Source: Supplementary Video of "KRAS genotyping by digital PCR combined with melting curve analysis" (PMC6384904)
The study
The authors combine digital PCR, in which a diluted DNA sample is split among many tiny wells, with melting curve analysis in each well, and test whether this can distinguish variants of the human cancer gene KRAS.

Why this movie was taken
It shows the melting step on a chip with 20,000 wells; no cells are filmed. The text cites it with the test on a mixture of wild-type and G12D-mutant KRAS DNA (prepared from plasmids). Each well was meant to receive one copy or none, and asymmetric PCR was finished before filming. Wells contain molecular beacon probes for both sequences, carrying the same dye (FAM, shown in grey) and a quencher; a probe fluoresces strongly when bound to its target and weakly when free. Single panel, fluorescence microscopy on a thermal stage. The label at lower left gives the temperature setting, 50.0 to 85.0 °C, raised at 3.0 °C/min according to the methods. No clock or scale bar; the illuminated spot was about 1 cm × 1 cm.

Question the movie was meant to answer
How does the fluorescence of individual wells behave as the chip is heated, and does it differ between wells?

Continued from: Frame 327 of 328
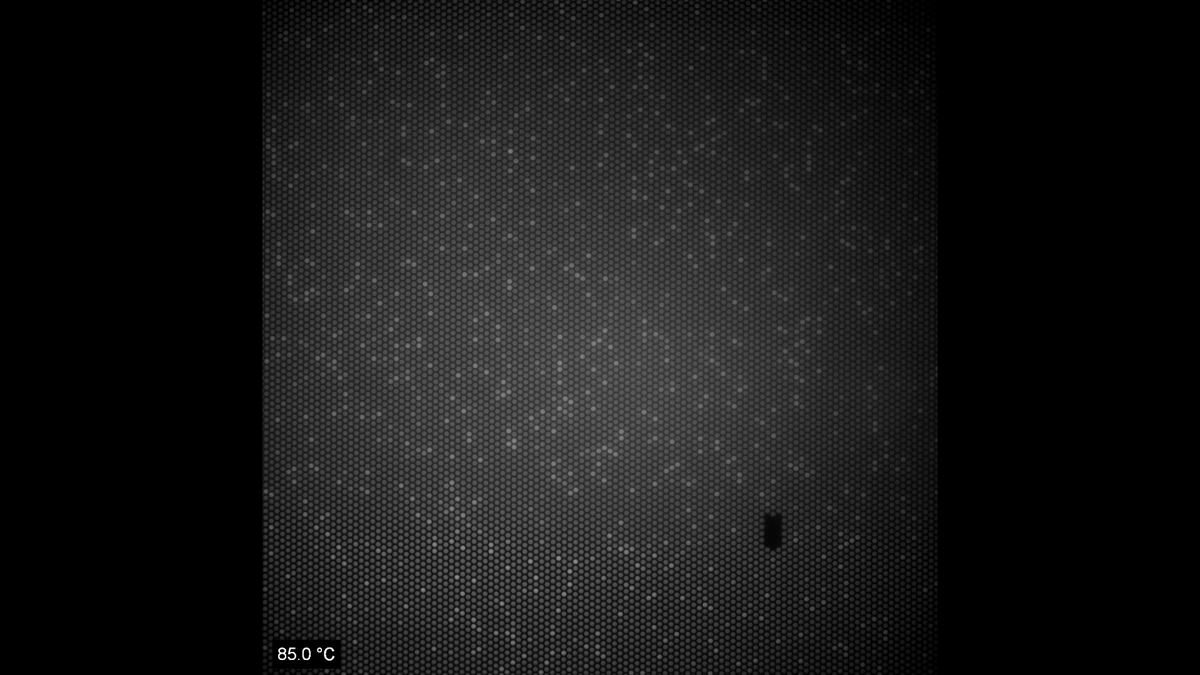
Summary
Each well is a separate asymmetric PCR. Wells that received KRAS template hold excess single-stranded product, and molecular beacons bound to it keep FAM away from the quencher. Heating separates beacon from product, the freed beacon can refold and quench itself, and the well fades. The clip has no clock, so times here come from the stated 3.0 °C/min.

At 50.0 °C a scattered minority of wells, roughly one in twelve, was bright. These duplexes held through 55 °C (about 1.7 min), and about a fifth of the extra glow was gone by 60.7 °C (about 3.6 min). Most of the loss came between about 60 and 73 °C (3.3–7.7 min), smoothly, but at two different temperatures. About a third of the positive wells faded fastest near 65 °C (5 min) and the rest near 68.5 °C (about 6.2 min). From 74.1 °C (about 8 min) to 85.0 °C (about 11.7 min) little more was lost, so beacon melting was probably almost complete, although positive wells kept a faint extra glow. Dim wells, probably without template, brightened by about a quarter over the ramp, faster above about 69 °C.

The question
The movie answers most of it. Wells with product lose about three quarters or more of their extra fluorescence on heating, whereas wells without product brighten slightly (compare frames 1, 106 and 226), and a near-plateau follows (frames 226, 292 and 327). The positive wells also differ from each other. At 65.3 and 69.0 °C (frames 147 and 180) they form two groups with few wells in between: early-melting wells keep about 50% and then 30% of their extra glow, late-melting wells about 70% and then 50%. The groups are intermingled on the chip, and wells of equal starting brightness fall into both, so neither position nor product yield explains the split. Two duplex stabilities do, which fits wild-type and G12D templates in separate wells. The movie alone does not show which group is which.

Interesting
1. All positive wells stay brighter than their neighbours through nearly 11 °C of near-plateau, and late-melting wells keep more (about 45% above dim neighbours at 85 °C, against about 23%). Cut beacons are one explanation, perhaps cut more often in one genotype; but a later digital PCR melting study using the same kind of chip describes its beacons as not degraded (PMC12515721), while cutting of beacons has been reported elsewhere (cited in PMC3084284). I am fairly sure of the difference, unsure of its cause. Cool and reheat the chip, or repeat with polymerase lacking 5′ nuclease activity.

2. A small number of positive wells fall between the two groups at 65.3 °C. They could have received one copy of each template, which random loading predicts for a few per cent of positive wells, or simply be noisy. My confidence is low. Look for two-step melting curves in these wells, and check that chips loaded with a single genotype lack them.

3. Dim wells brighten on heating although FAM usually dims. Opening of free hairpin stems would do this, but the gaps between wells brighten too, in somewhat smaller proportion, so background or lamp drift may contribute. My confidence is moderate. Heat the beacons without template, alongside a FAM strand lacking quencher and wells without dye.

